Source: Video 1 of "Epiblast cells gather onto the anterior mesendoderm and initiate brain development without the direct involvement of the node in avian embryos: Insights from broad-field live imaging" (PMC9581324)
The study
The authors culture early chicken embryos outside the egg and film them to learn how cells of the anterior epiblast (the upper cell sheet of the blastoderm) behave during the stages in which brain and head form. Other movies in the set use fluorescently labelled cells or grafted tissue.

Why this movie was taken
It is the starting, label-free recording of a whole cultured embryo with no graft described. It is a single grey-scale view from the epiblast side with transmitted light, so brightness shows how much light passes through the tissue; there is no fluorescent marker. In the paper, the area pellucida is the median part of the blastoderm and the area opaca surrounds it. Frames were taken every 25 min starting from stage 4 (55 frames, about 22.5 h if each frame is one time point). No clock, scale bar or orientation label is visible in the frames supplied.

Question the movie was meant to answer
How does the form of the embryo change from stage 4 onward, and is any large-scale tissue movement visible in the anterior epiblast, and if so when and where?

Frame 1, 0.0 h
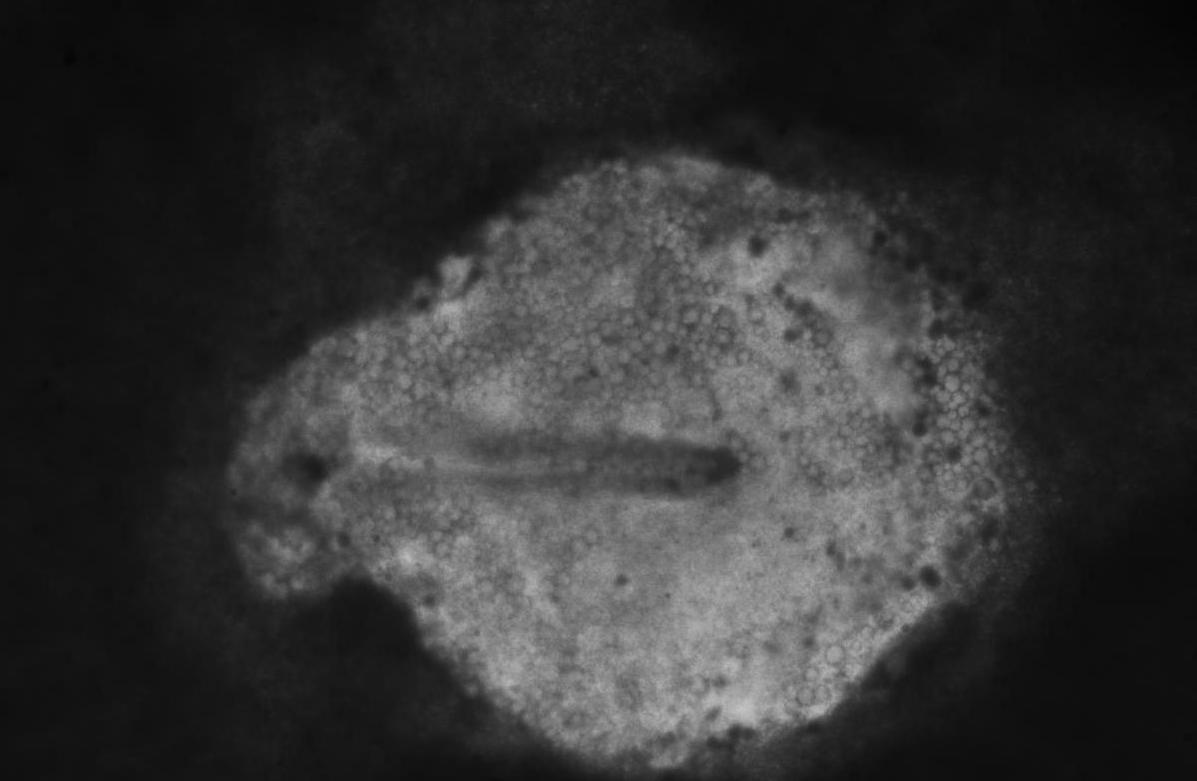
The chick blastoderm is about to turn from a flat sheet into an axis with a brain at one end. Its translucent area pellucida, where the embryo proper forms, is ringed by the area opaca, whose yolk-laden cells block light. During gastrulation, epiblast cells move into the primitive streak and leave beneath it as mesoderm and endoderm. Work in other embryos shows that Hensen's node, at the streak's front end, supplies axial mesoderm and neural-inducing signals, and later regresses tailward. Epiblast ahead of and beside the node contains the future brain and head ectoderm; the recording asks whether this tissue moves on a large scale, when and where.

The embryo now fits stage 4: the streak runs as a dense band with a paler groove along part of its length, and ends in a compact dark tip at the place of the node, where lower-layer cells may add to the density. The tip faces the broad part of the pear-shaped area pellucida, which makes that end anterior. No head process, neural fold or somite is visible, so the anterior epiblast still looks flat. Rounded, vesicle-like bodies in front of the node and along the anterior margin are probably yolky lower-layer cells seen through the epiblast, so their later shifts need not report epiblast movement.

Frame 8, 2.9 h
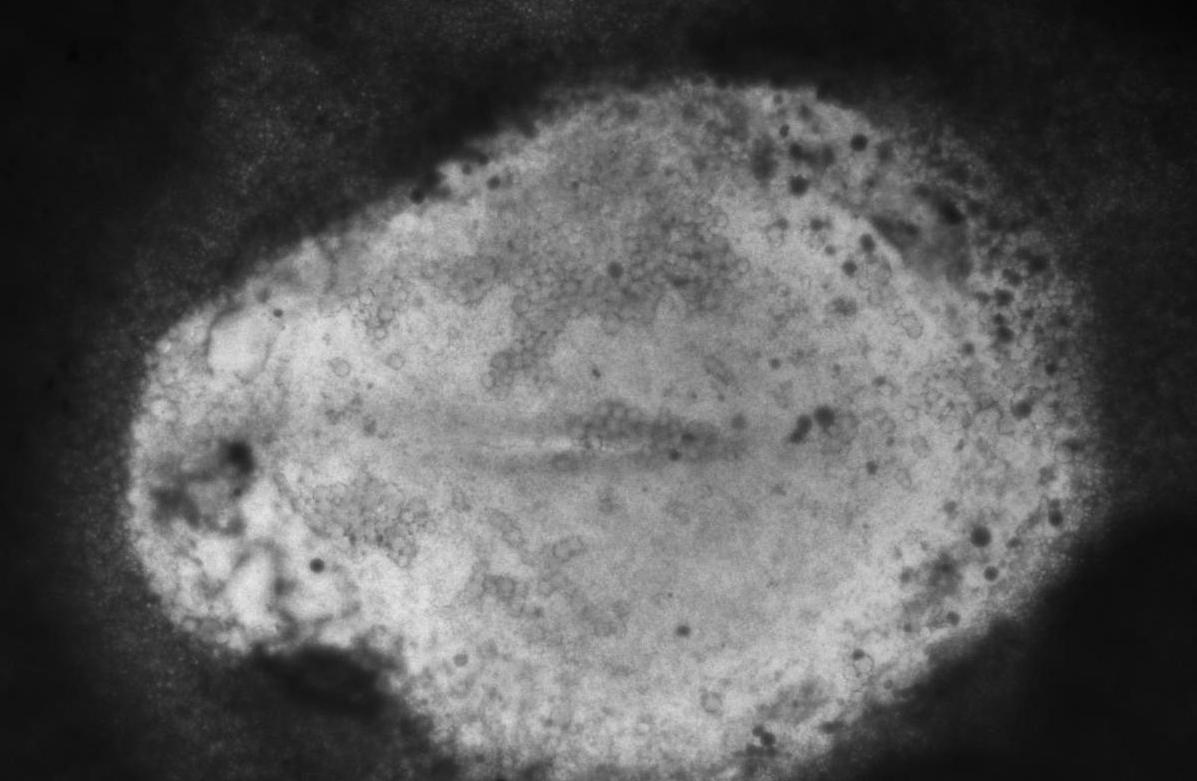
The blastoderm is spreading and clearing while the streak keeps its place within it. The area pellucida lengthens by about a quarter and its posterior notch shallows, while the streak's front end keeps about the same relative position along it. This fits overall expansion, probably helped by tension from the spreading blastoderm edge, rather than node regression. Specks on both flanks move outward and those near the anterior margin move forward, again as expansion predicts; no fold or convergence is evident in the anterior epiblast.

The streak's dark tip loses its density by 1.2 h as a small dark cluster separates from it and then drifts forward, farther than the streak's front. In chick, definitive endoderm pushes the hypoblast forward, but that replacement is largely complete by stage 4 (PMC2000891). The cluster may therefore ride on late endoderm, or on axial mesendoderm, which the node extends forward from stage 5 in labelled embryos (PMC9017232). The streak behind the tip stays dense along its core, so the streak is not lost; its softer look could partly be a focus change.

The vesicle-like bodies disappear from much of the field, leaving patches beside the streak, so the lower layer is probably thinning, using yolk or being rearranged.

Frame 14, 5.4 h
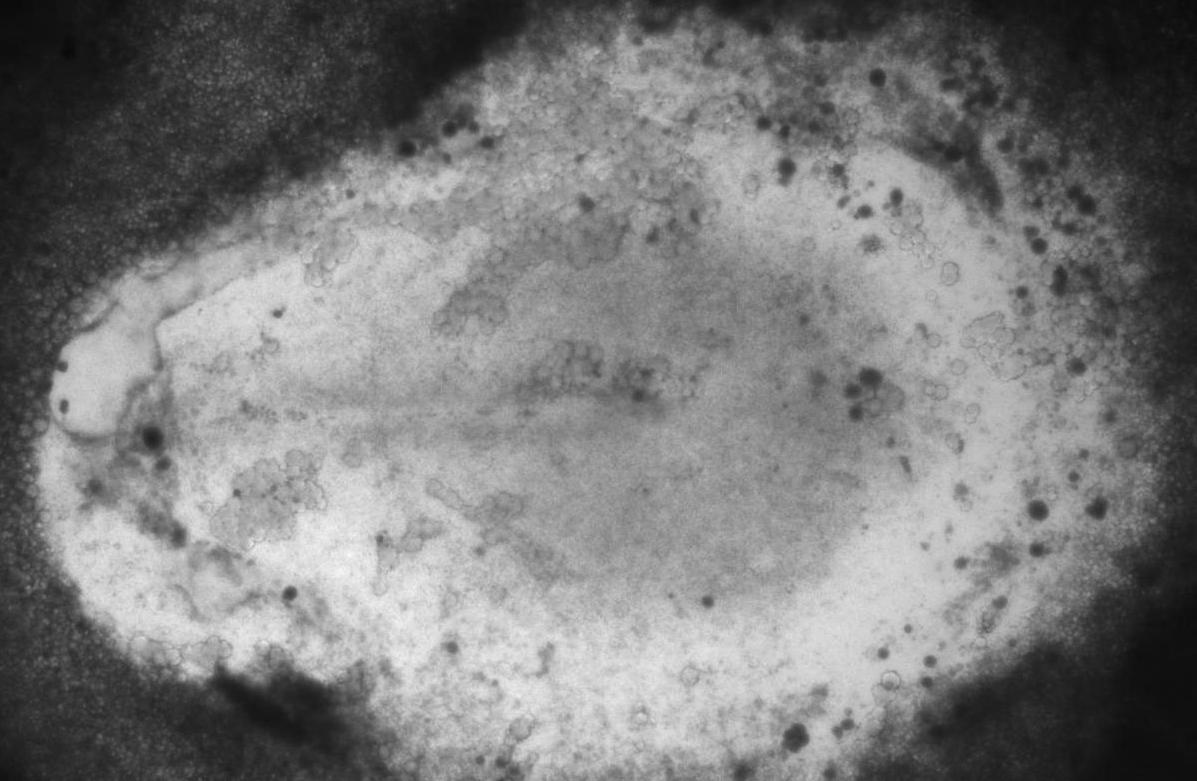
The anterior epiblast is probably beginning to thicken into a neural plate, while the node may be starting to move tailward. From about 4.2 h the tissue around and ahead of the streak tip reads as a broad, smooth disc that passes less light, bounded in front by a clearer crescent. Taller epiblast cells would absorb or scatter more light, but mesoderm and endoderm spreading beneath could add to the shading.

The pellucida lengthens by another 15% or so, yet the streak's front end shifts gradually backward and the tissue ahead of it lengthens. Uniform expansion alone would not do this, so early regression is plausible, although the streak's front is faint. The dark cluster stays about as far from the anterior margin, so the advancing front of the blastoderm may carry it. No fold, clear head process or directed epiblast flow shows yet.

At the posterior margin clear pockets merge into a larger space, probably fluid or a gap in the lower layer.

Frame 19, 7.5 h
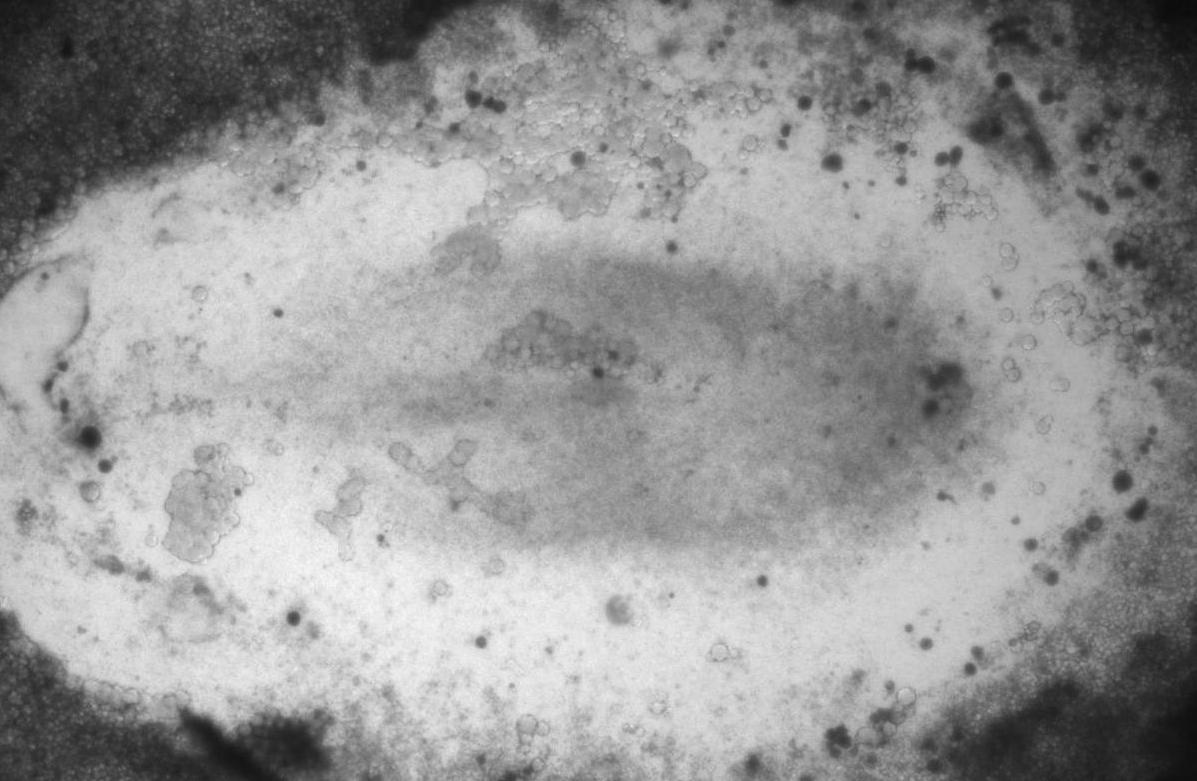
The presumptive neural plate is narrowing toward the midline and lengthening, the first sign here of large-scale movement in the anterior epiblast. Its dense domain loses roughly a fifth of its width, mostly from about 6.2 h, and its sides sharpen. Meanwhile the distance from the streak's faint front end to the domain's anterior edge grows by about a third, more than the pellucida lengthens. Expansion alone would not narrow it, so convergent extension, with cells intercalating toward the midline, is likely. Cell thickening and shifting mesoderm could also redraw the boundary.

Tissue now parts along the axis near the streak's front. Dark specks ahead of that level travel forward, near the midline and beside the plate, while yolky patches at and behind it travel tailward; several spots on the dish or optics stay fixed, so this is tissue movement. It fits axis lengthening with the node starting to regress, although the specks' layer is unknown and the posterior margin moves tailward too.

On one flank, yolky patches move outward while the plate's edge moves inward, so the lower layer is not simply carrying the plate. The dark cluster keeps pace with the plate's front, suggesting that plate extension contributes to its drift. No fold or somite is evident.

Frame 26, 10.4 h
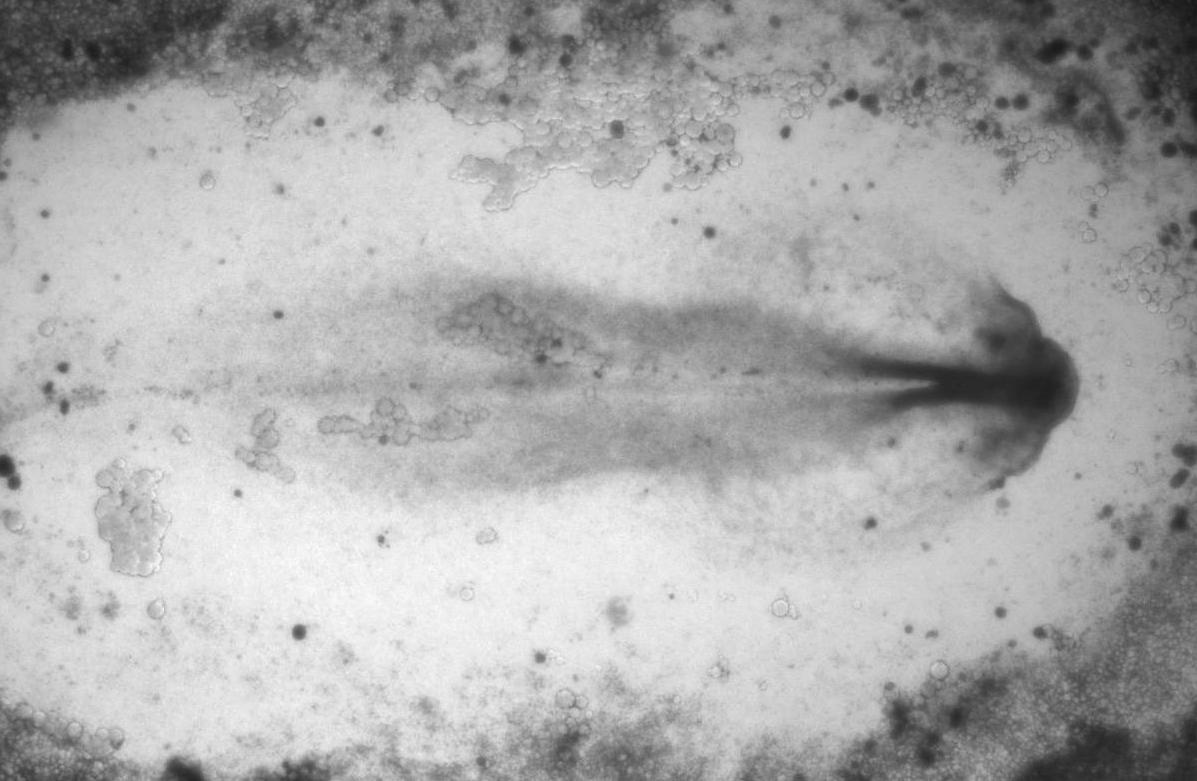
The head is now forming: the anterior neural plate draws sharply toward the midline and folds up. Paired dense ridges show faintly behind the plate's front at 7.9 h and clearly at 8.3 h. By 9.2 h they meet in a V opening tailward, capped by a sharp-edged crescent, probably the head fold. The crescent then bulges forward and rounds. Light must cross stacked or steeply tilted layers there, though converging mesoderm and foregut endoderm could add density.

Narrowing is strongest in front, where the broad dense plate gives way to the narrow V and its flanks clear; farther back it loses roughly a third to two-fifths of its width, and a pale midline groove emerges. A dark speck just outside the plate on each flank moves forward and toward the midline, so tissue beside the plate converges too, although the specks' layer is unknown. The area pellucida widens toward the rear and is not consistently squeezed beside the head: one margin shifts slightly inward while the other does not. Convergence and bending therefore explain the narrowing better than pressure from outside.

Yolky patches beside the posterior axis drift tailward, one also toward the midline. One body of the dark cluster leaves the midline after 9.2 h and moves out under the crescent's flank, so deeper tissue there is spreading sideways as the plate narrows. No somites are distinguishable.

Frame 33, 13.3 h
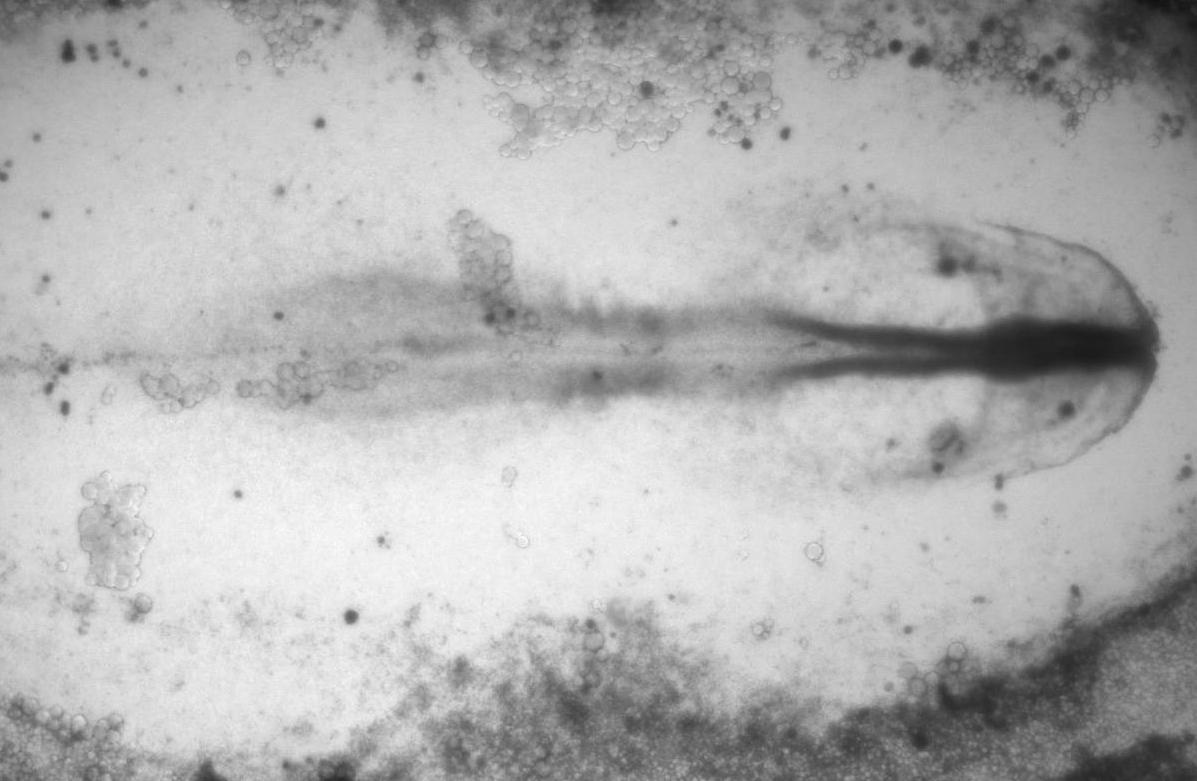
The brain rudiment is rolling up while the head lifts off the blastoderm. The ragged crescent becomes a smooth, sharp-edged dome that advances forward throughout, somewhat faster between 11.2 and 12.5 h, supporting the head-fold reading. Its flanks clear as density concentrates at the midline, as expected if neural tissue gathers into the folds, leaving thinner surface ectoderm and mesenchyme beside them. The folds' open V becomes long, nearly parallel ridges that extend tailward; they may be touching in front, but this view cannot show fusion. The curved rear border of the grey head tissue may mark the foregut opening. The dark body that left the midline cluster now travels tailward near that border while the head advances, so deep tissue and head move in opposite directions.

The trunk plate narrows by a further third to almost half. Yolky patches near the posterior midline travel tailward, while lateral ones shift less, consistent with axial elongation and node regression. Dense blocks flank the midline, and on the clearer flank three clefts emerge between about 12.5 and 13.3 h, so the first somites appear close together in time; another chick study found them sequential, about 75 min apart (PMC11025740).

The area opaca advances on one flank only, partly because the whole blastoderm slides sideways, so it cannot readily explain the bilateral narrowing.

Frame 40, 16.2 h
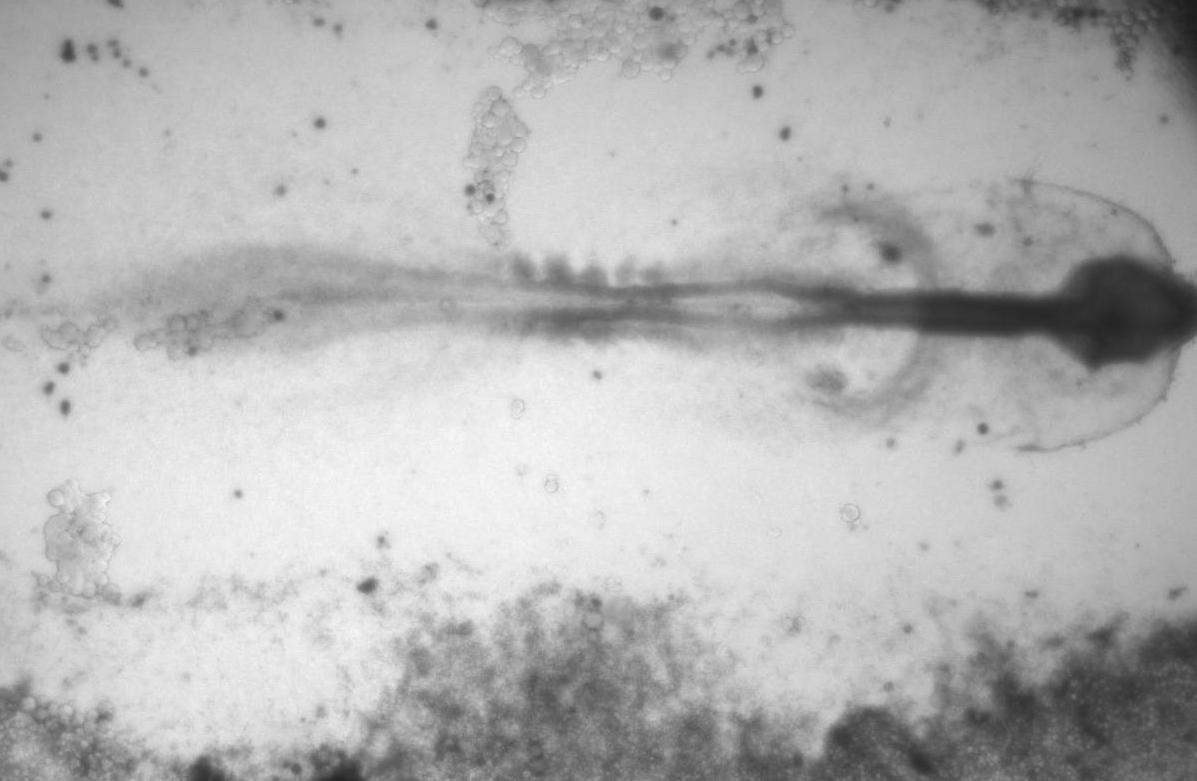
The front of the neural tube is swelling into a brain vesicle as the folds behind it close. The rudiment's front end widens by roughly three-quarters, becoming a rounded bulb by 15.0 h and an angular one by 16.2 h. This is probably forebrain with optic vesicles bulging out, though a dark body overlapping one flank exaggerates its point. The region just behind stays narrow, so this local broadening reverses the earlier convergence; lumen pressure and wall bending are likely causes.

The pale gap between the folds shrinks tailward. They also approach at somite level, leaving a lens-shaped opening just ahead of the first somites. Its place fits the rhombocervical opening, which in cultured chick embryos forms when the folds bulge together near the first somite pair while zippering from the midbrain stalls (PMC13680966), though fusion remains unseen here. Four or five distinct blocks along one flank confirm somites.

The curved border sharpens into a thick arch that moves tailward while the head advances, supporting foregut lengthening; heart-forming mesoderm may thicken its rim. Posterior midline yolk patches move tailward about three times farther than the lateral patch, as axial elongation continues. The brain reaches the frame edge, limiting further length measurements.

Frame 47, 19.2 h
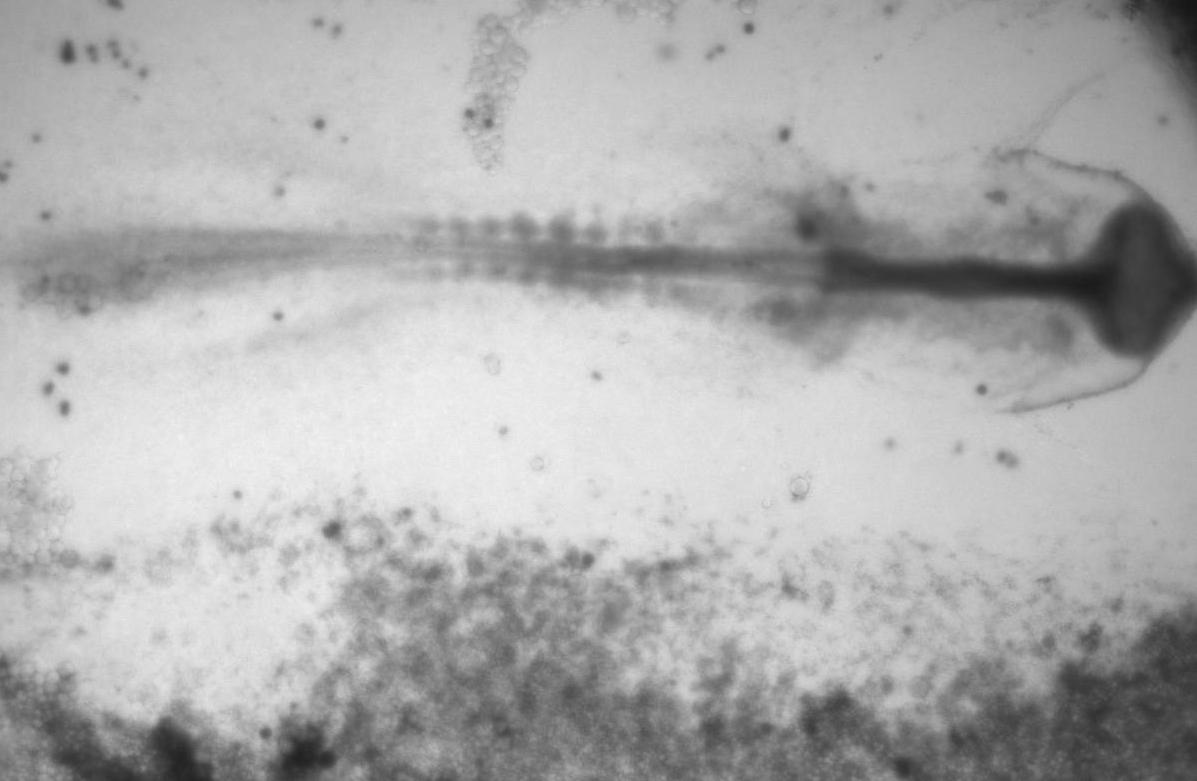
The forebrain is pushing out optic vesicles while the body wall closes beneath the head. The bulb widens steadily by about half into a symmetric hammer shape, while the neck just behind it stays narrow; farther back the tube's outline turns faintly wavy from about 17.9 h, perhaps the first sign of further vesicles. The two-sided outgrowth supports the earlier optic-vesicle reading and makes the overlapping dark body an insufficient explanation; local wall bending and lumen pressure probably drive it.

The foregut arch moves tailward throughout. Between 17.1 and 18.3 h its limbs draw inward, and the pale bay between them gives way to dense tissue flanking the midline. This fits foregut closure and approaching heart primordia, though heart fusion is not resolved and no beat could be seen at this sampling.

The lens-shaped neural opening shrinks to a slit by 18.3 h and is nearly gone by 19.2 h, so the folds meet at least closely there. Somites extend tailward, to about seven or eight on one flank and now faintly on the other. Farther back the plate narrows and yolky patches move tailward, so axial elongation continues.

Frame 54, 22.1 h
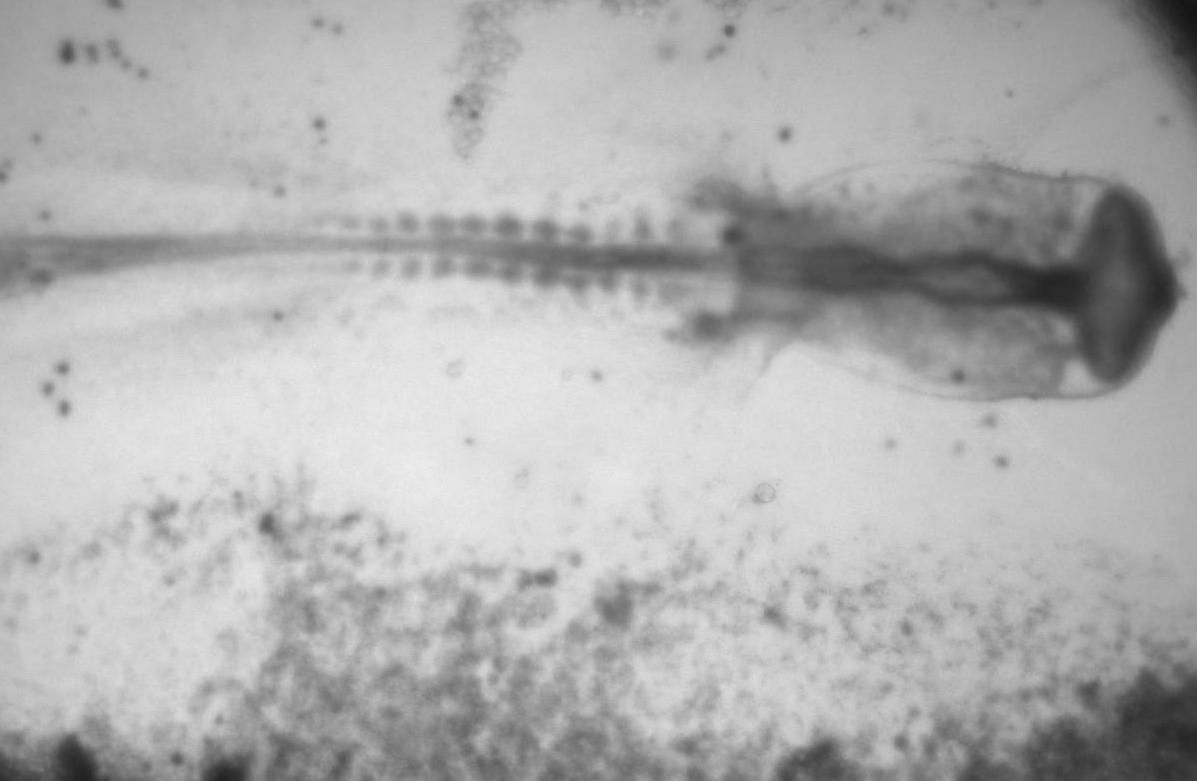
The brain tube is now dividing into a series of vesicles as the head lengthens above the foregut. The optic outgrowths widen by about another fifth. Behind them the faintly wavy tube becomes distinctly wavy by 19.6 h; from about 20.0 h a paler centre appears and its walls then bow apart around it, probably the midbrain lumen inflating, with hindbrain behind.

The foregut arch and its flanking dense tissue move tailward while the forebrain and the somites slip back only slightly. The arch travels about four times as far as either, and the distance from it to the widest part of the forebrain grows by about a fifth, so drift alone cannot explain the lengthening. Dense wings flaring from the arch are probably vein roots of the forming heart, which is still unresolved. The thin flaring edges beside the head become a continuous contour enclosing mottled tissue, probably surface ectoderm folding under the head, though an early amniotic fold is possible.

Somites now stand in pairs, about ten on the clearer flank, and the posterior plate keeps narrowing. The adjoining area opaca loosens into clumps and pale gaps, possibly developing blood islands and vessels.

